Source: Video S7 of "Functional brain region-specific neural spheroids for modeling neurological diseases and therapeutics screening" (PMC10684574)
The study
The authors mix neurons and astrocytes derived from human induced pluripotent stem cells in set ratios, let them aggregate into spheroids, and use calcium activity as a readout for disease modelling and drug testing.

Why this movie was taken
It shows spheroids with a single neuron type, GABAergic neurons engineered to carry APOE4/4, an Alzheimer's disease risk genotype, plus astrocytes (90% neurons, 10% astrocytes). Companion movies show wild-type GABAergic spheroids and the same types loaded with Cal6 dye. Grey signal is GCaMP6f, a calcium sensor delivered by AAV under a CAG promoter to neurons and astrocytes alike (brighter when calcium rises), so brightness alone does not tell the cell types apart. Two spheroids are shown, left and right; whether they were filmed together is not stated. Live spinning-disk confocal, 20x water objective, after about 3 weeks of culture; 480 frames at 1.6 per second, about 5 min, played at 21 per second. No scale bar or clock; spheroids are generally under 400 µm across.

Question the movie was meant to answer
Does calcium change over time in these spheroids, and if so where, how often, and with what timing between cells?

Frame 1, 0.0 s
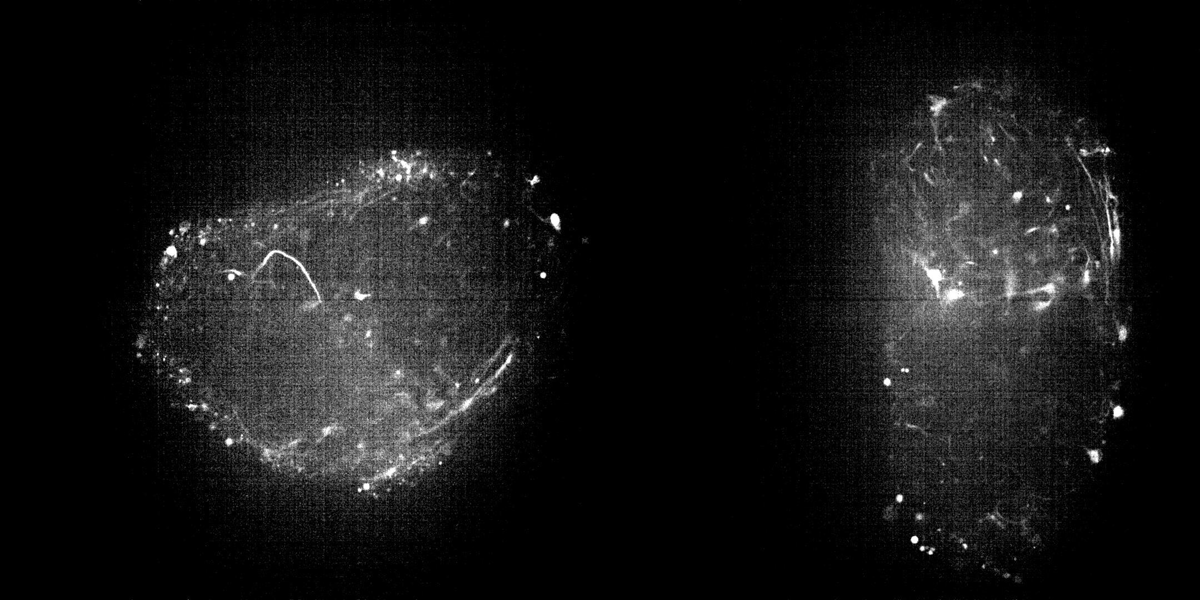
Each spheroid is a ball of human iPSC-derived GABAergic neurons carrying APOE4/4, packed with about one astrocyte for every nine neurons. When a neuron fires, voltage-gated channels admit calcium and GCaMP6f brightens within a fraction of a second, then dims over roughly a second as pumps clear it; astrocytes generally produce slower rises, largely by release from internal stores. GABA normally inhibits mature neurons but can depolarize immature ones, so whether a network with no glutamatergic neurons can fire together is an open question. The recording asks which cells change calcium, how often, and whether they do so together.

At the start, the cells have held together as compact tissue and grown processes. A long, smoothly arched neurite-like process crosses the left spheroid, bundles of fibres follow the margins of both, and one half of the right spheroid holds a much richer mesh of processes than the other. Bright cell bodies are scattered, with many at the rim, probably because virus and light reach the surface best. Some compact round bodies there may be stressed or dying cells with persistently high calcium. One frame cannot separate high calcium from high sensor expression, so no activity can be inferred yet.

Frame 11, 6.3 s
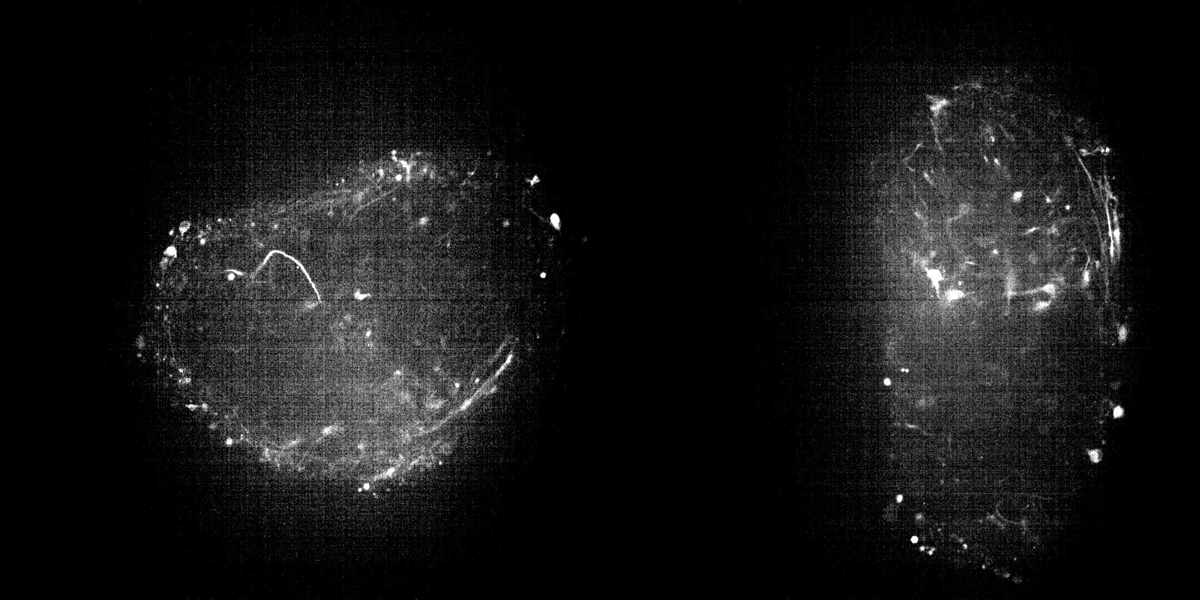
Calcium is changing cell by cell in the left spheroid, without a burst sweeping through the tissue. One rounded cell on its upper-left rim, faint at the start, brightens between about 1 and 2 s and is still elevated at 6.3 s. That is longer than GCaMP6f needs to report a single spike, so a train of spikes with continuing calcium entry, or a slower store-driven rise in an astrocyte, is more likely. Its shape does not decide which.

Meanwhile, part of the cell cluster along the upper rim and a cell body below it fade over several seconds, probably as pumps clear calcium from activity that began before recording. The fading does not look like general bleaching, since the arched process and many bright bodies hold steady. Those steady signals may reflect strong sensor expression or sustained calcium. One cell rising while others recover argues against spheroid-wide synchrony so far. The right spheroid shows no clear event.

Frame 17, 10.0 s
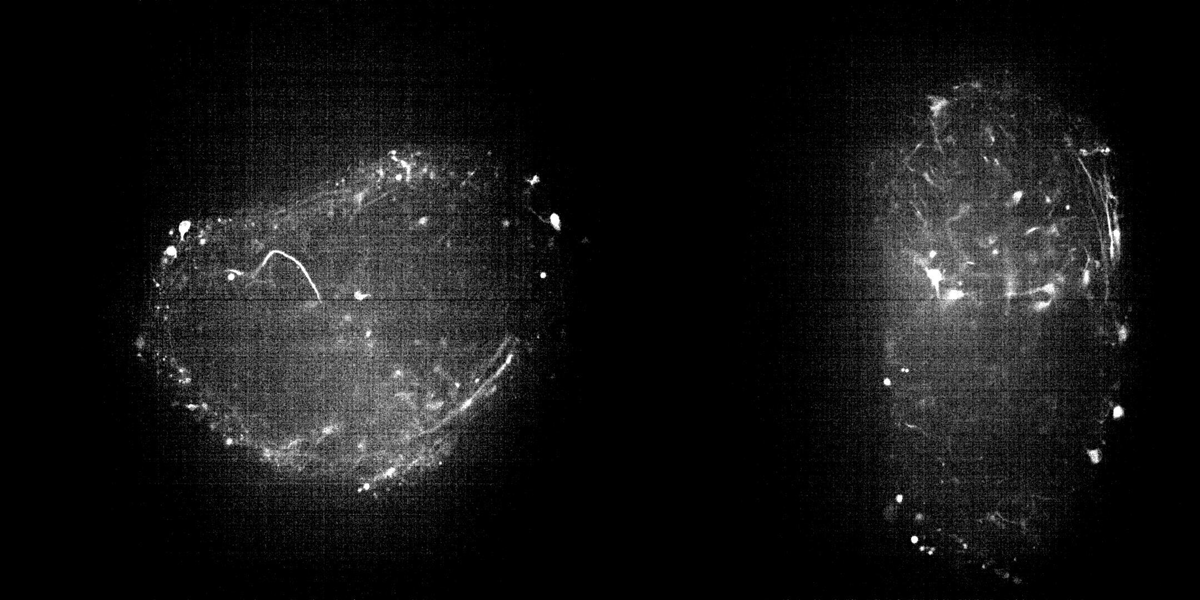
Cells in the fibre-rich half of the right spheroid now take in calcium together, while the left spheroid's activity stays local. Between about 6 and 10 s a small cell next to the brightest body at the border, a fainter cell deeper in that half and a third cell beyond it all brighten within a second or two of each other, and the mesh of processes around them lifts slightly too. Large bright bodies among them hold steady, so this is not a focus shift. Such joint entry could come from GABA acting as a depolarizing transmitter, from gap junctions, or from astrocytes; one event cannot choose.

On the left spheroid's upper-left rim, the cell that rose earlier loads again. It falls through 8 s, its edge brighter than its centre, perhaps because GCaMP6f is largely kept out of the nucleus, then climbs sharply between 9.4 and 10.0 s. Such a fast jump fits a burst of spikes opening voltage-gated channels, and its return after about 8 s suggests intermittent firing. This shifts the balance somewhat toward a neuron, though some astrocytes also show fast, repeated store release. Its bright neighbour shows no matching rise.

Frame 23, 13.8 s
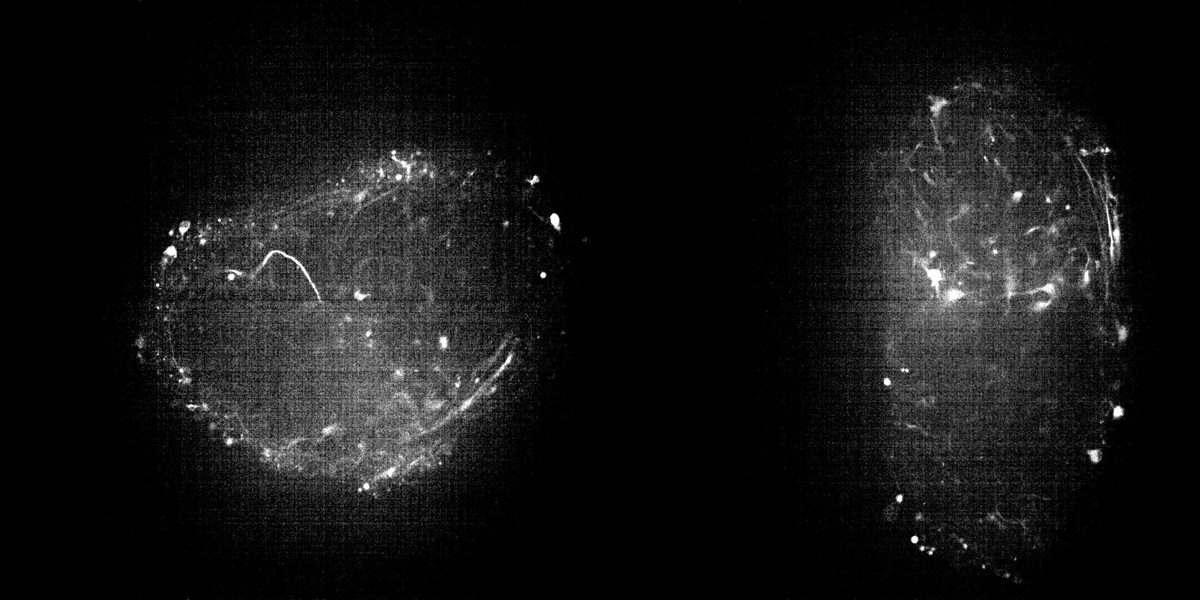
A second cell of the left spheroid takes in calcium while the rim cell recovers, and fainter neighbours join it, so a small group rather than a single cell is active there. The cell lies inside the tissue, on the side away from the rim cell. It emerges by about 11.3 s, is bright by 11.9 s and stays high through 13.8 s, and several dim cells around it, out to the nearby margin, rise in the same few seconds. A climb over more than one frame followed by a plateau fits a spike train adding calcium faster than pumps remove it, but a store-driven astrocyte rise fits equally well. Shared input or coupling between neighbours could recruit the group.

The rim cell dims over about 3 s, leaving a brighter edge around a darker centre, slower than recovery from one spike. A small cell deeper in the upper half also fades. The interior rise follows the rim cell's jump by roughly a second, but one pairing across the spheroid cannot show a connection.

In the right spheroid, the cells of the fibre-rich half stay loaded together through 13.8 s, while the sparser half stays quiet.

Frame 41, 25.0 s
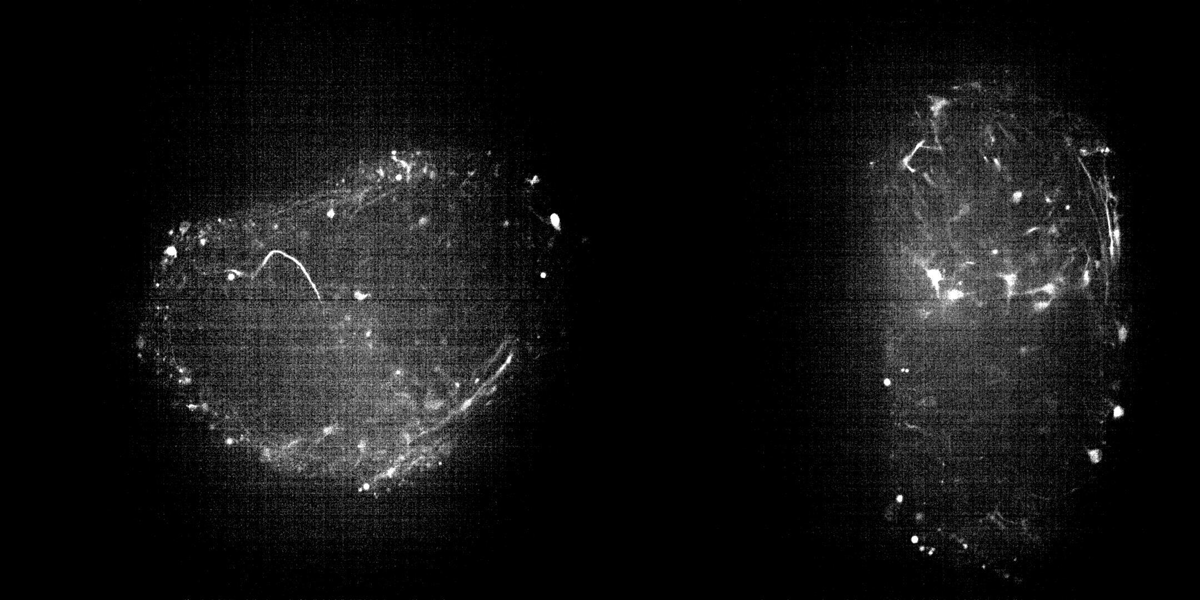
Calcium activity passes to new cells in both spheroids while the cells that were loaded recover. In the left spheroid, the interior cell and its faint neighbours stay high to about 15.6 s, then dim together and are at rest by about 19 s, so entry or release stopped and pumps caught up. A cell beneath the upper margin starts to load at about 16 s, is bright by 18 s and stays raised through 25.0 s, which could be prolonged spiking or astrocyte store release. A branched cell near the lower margin begins to load at about 19 s and flickers upward, with peaks near 22, 23 and 25 s before 25.0 s is over. Its stepwise climb suggests repeated small bursts adding up.

In the right spheroid, the fibre-rich cells that rose together also recover together by about 16 s. Only then do cells at the border load: one with a short upright process from about 17 s, another from about 21 s. A bent process at the edge of the fibre-rich half fills from about 21 s and is strong at 25.0 s. Neighbouring fibres hold steady, favouring local entry or release over a focus shift. Synchrony exists here, but only within a region.

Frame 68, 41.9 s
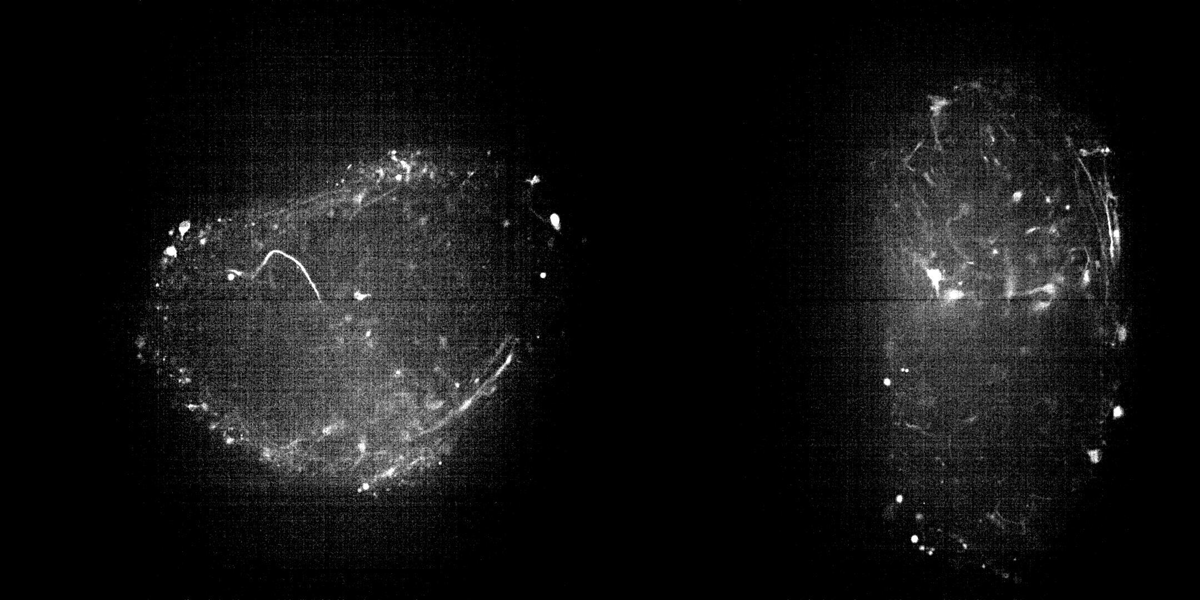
The fibre-rich half of the right spheroid fires as a group again, about 28 s after its first joint event, so the tissue there shares a recurring drive. The same cells and surrounding mesh rise from about 35.6 s and fall by about 41 s, while the sparser half does not follow. Border cells and the bent process, loaded since about 20 s, and one sparser-half cell bright from about 27 s, have mostly recovered by 41.9 s.

In the left spheroid, activity stays in single cells and small groups. The rim cell loads at 30.0 s, again at about 35 s before it has recovered, and once more at 41.2 s, which fits clustered bursts. The interior cell rises at about 33 s, peaks near 36 to 38 s and is almost at rest by 41.9 s, and its faint neighbours rise with it, so this group too has repeated.

The branched cell near the lower margin stays loaded throughout, highest near 26 to 34 s and still raised at 41.9 s. An episode of some 20 s with rapid flicker fits a long series of small bursts, though astrocyte store release is possible. Cells beneath the upper margin overlap in time without a fixed order.

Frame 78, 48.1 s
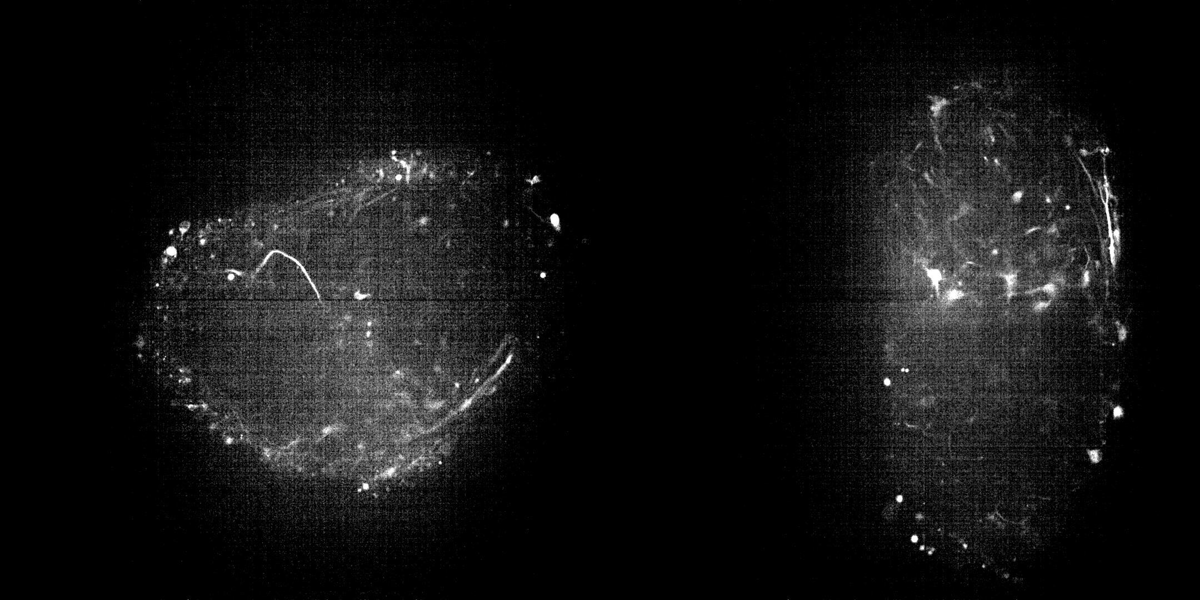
The cells of both spheroids are now out of step, and long processes join the activity. The left rim cell peaks at about 43 s and recovers over some 4 to 5 s to a brighter edge around a darker centre, the same rapid loading and slower clearance as before, consistent with intermittent bursting. The branched cell near the lower margin ends its long episode, falling to rest between 42 and 45 s. It had been loaded for more than 20 s, far longer than one spike or short burst would leave it, so calcium entry or release must have been renewed until now. Under the upper margin, one cell loses calcium while another rises from about 43 s; one such offset pair may be chance.

In the right spheroid, the group in the fibre-rich half is at rest. Instead, a forked process in the marginal fibre bundle fills abruptly at about 43.8 s along its whole length and stays bright. Parallel fibres beside it hold steady, so this is calcium in one cell rather than a focus change. A branched cell at the border then brightens along its body and short processes from about 46 s. Neither spheroid is active as a whole.

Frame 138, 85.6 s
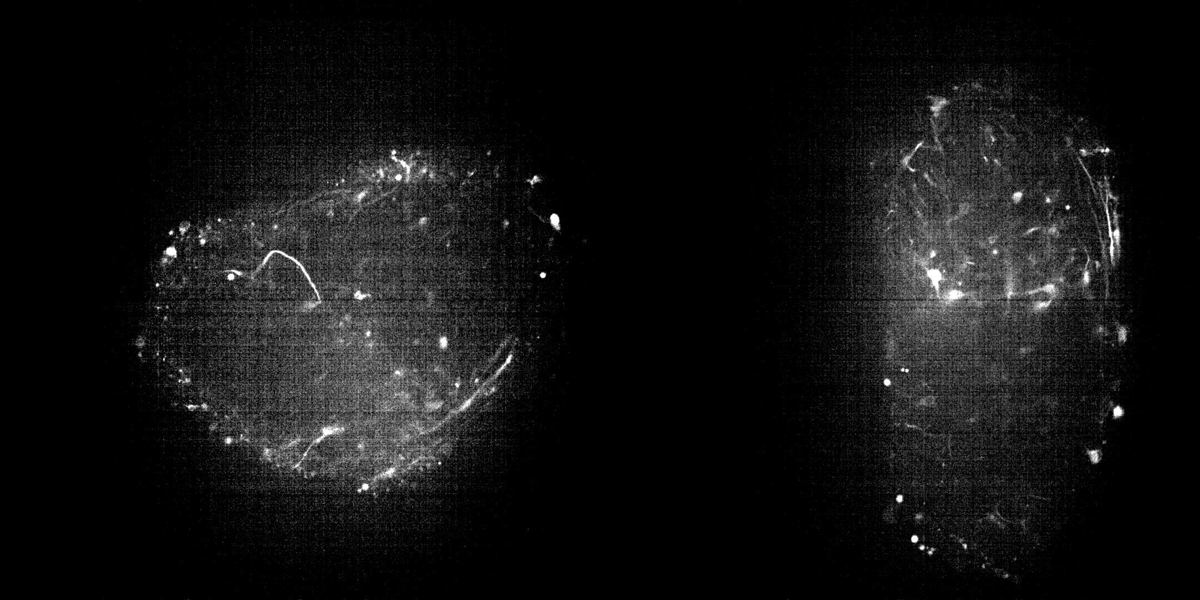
The joint activity in the right spheroid's fibre-rich half proves to be rhythmic. The group loads for a third time from 57.5 to 66 s and a fourth from about 81 s, with 22 to 28 s between starts, and a thin branched process lights up at 60.6 s inside the third event. In other work, immature human neurons oscillated together through gap junctions without needing chemical synapses [PMC12607754]; depolarizing GABA or astrocyte coupling are alternatives. Other right-spheroid cells keep their own timing: the forked marginal process loads until about 57 s and again from about 69 s, a sparser-half cell flashes near 54 s, and the bent process refills from 76 s and is fading at 85.6 s.

In the left spheroid, the interior cell and its neighbours load together near 55 s and again from 83 s. The rim cell loads at 57.5 s and weakly near 83 s, so the two stay loosely close in time. A second branched cell near the lower margin, separate from the earlier one, fills along its body and a long process from about 81 s. The small cell beneath the upper margin bursts near 68 and 79 s.

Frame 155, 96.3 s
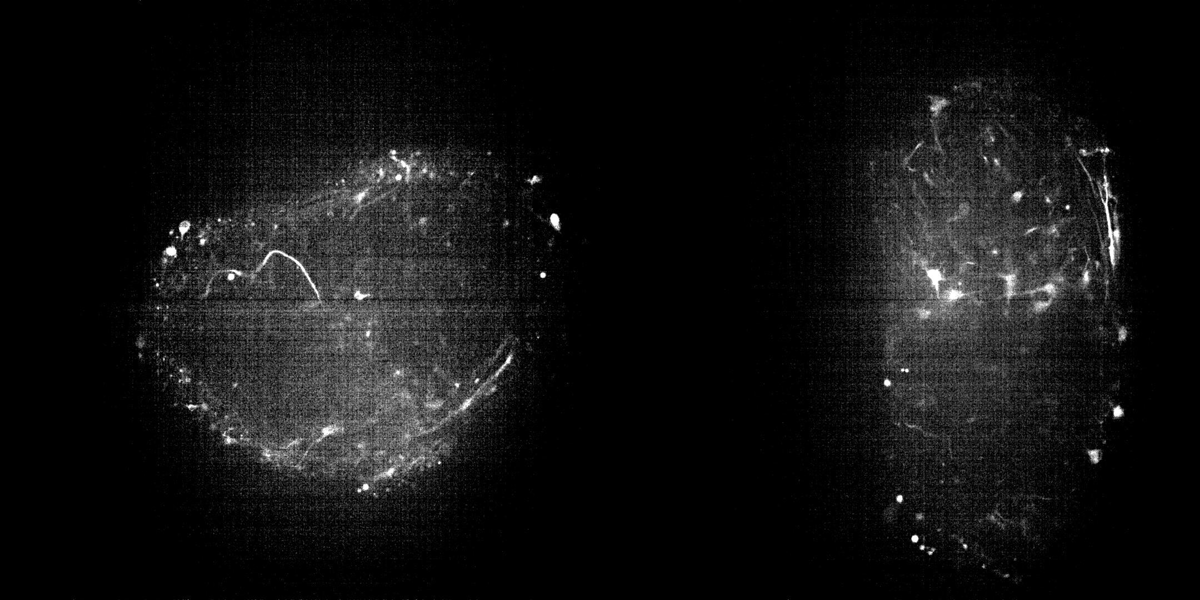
Calcium clears at different rates in the left-spheroid cells that were raised together. The interior cell stays high to 87.5 s and is almost at rest by 91 s. The branched cell near the lower margin keeps its body and process filled to about 91 s, then dims gradually, still raised at 96.3 s. Such a long plateau, like that of the other lower branched cell earlier, suggests that these cells share a slow mode of entry or release, either sustained bursting or astrocyte stores.

As they recover, the upper-left rim cell loads again abruptly at 93.1 s, peaks at about 95 s and is still bright, further supporting intermittent bursting. A fine process beyond the arched neurite also emerges from about 91.3 s, too quickly for growth; local calcium entry is likely, though a slight focus change is possible.

In the right spheroid, the fibre-rich group finishes its fourth joint event by about 90 s and returns to rest, and the bent process has recovered by then. In the pause that follows, a cell at the border brightens with a short process, from about 91 s, and the forked marginal process stays filled. Border cells were also active after the first joint event, so they may tend to fire between the group's events.

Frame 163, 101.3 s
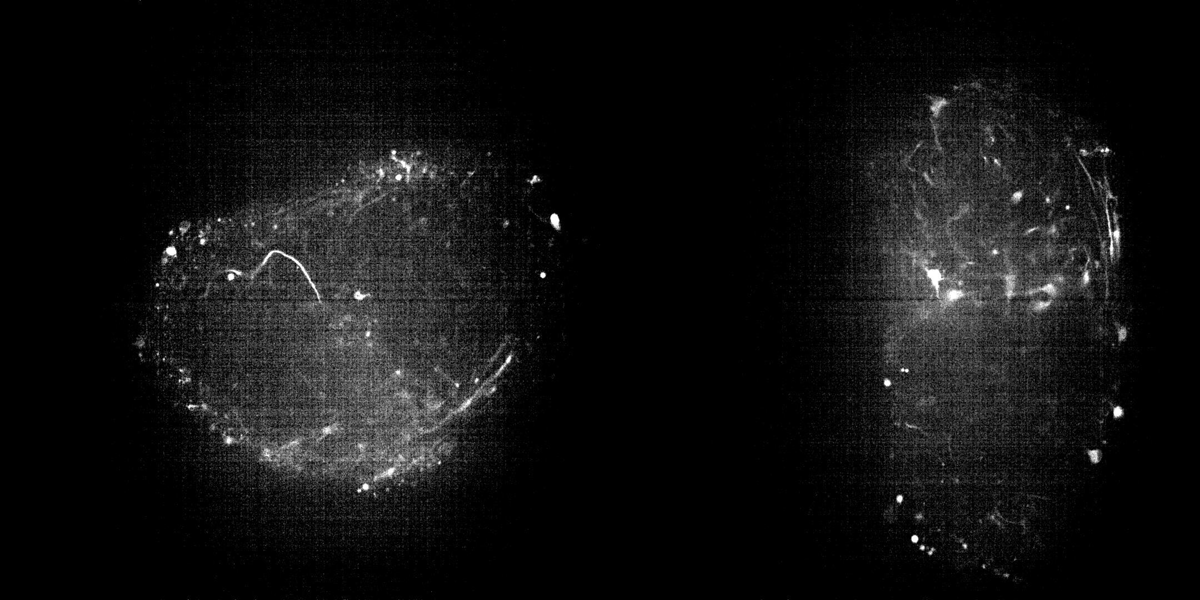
Several cells that were loaded with calcium clear it in these five seconds, and few new rises replace them. The left rim cell, past its peak at 96.3 s, shows a brighter edge around a darker centre by about 98 s and is faint by 101.3 s. Repeating this recovery shape suggests the same cycle of burst-like loading followed by pump-driven clearance. A cell beneath the upper margin also loses its signal by about 98 s. The two falls overlap, and both had risen near 93 s, but one overlap is weak evidence for coupling. The branched cell near the lower margin ends its episode by about 101 s, its process dimming along with its body.

In the right spheroid, the fibre-rich group is between its joint events, and the cells active in that pause now recover: the forked marginal process loses most of its calcium by 101.3 s and the small cell just below the border fades. The arched neurite and many bright cells hold steady above their surroundings. The diffuse background has slowly dimmed since the start, so some bleaching is likely, but these abrupt falls in single cells are calcium recovery.

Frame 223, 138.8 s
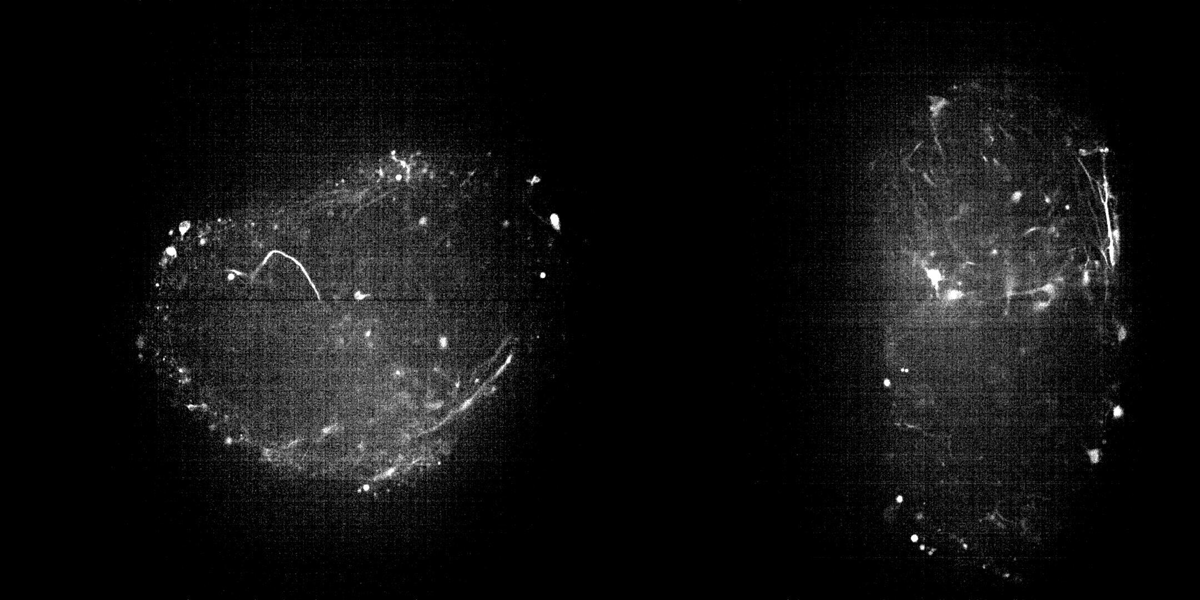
The right spheroid's fibre-rich half keeps its rhythm, with a fifth joint event from about 104 to 111 s and a sixth from about 132 to 139 s. Its cells rise within a second or two of each other and the diffuse mesh brightens with them, while the sparser half again shows only its own events. There, one cell flashes near 111 s, then loads with its processes from about 125 to 134 s. The forked marginal process stays filled from about 105 to 119 s and the bent process flickers weakly, so these cells follow their own timing.

The left spheroid never falls fully silent. Its rim cell loads at 103.8, 116 and 136 s. A cell beneath the upper margin is filled from about 104 to 114 s and another upper interior cell from about 130 s onward. The deeper interior cell loads at 116 s and again at 135.6 s, both times within a second of the rim cell. The second time, its faint neighbours rise too. This repeat makes shared drive more plausible, but the rim cell also loads alone, and two frequent bursters will often coincide.

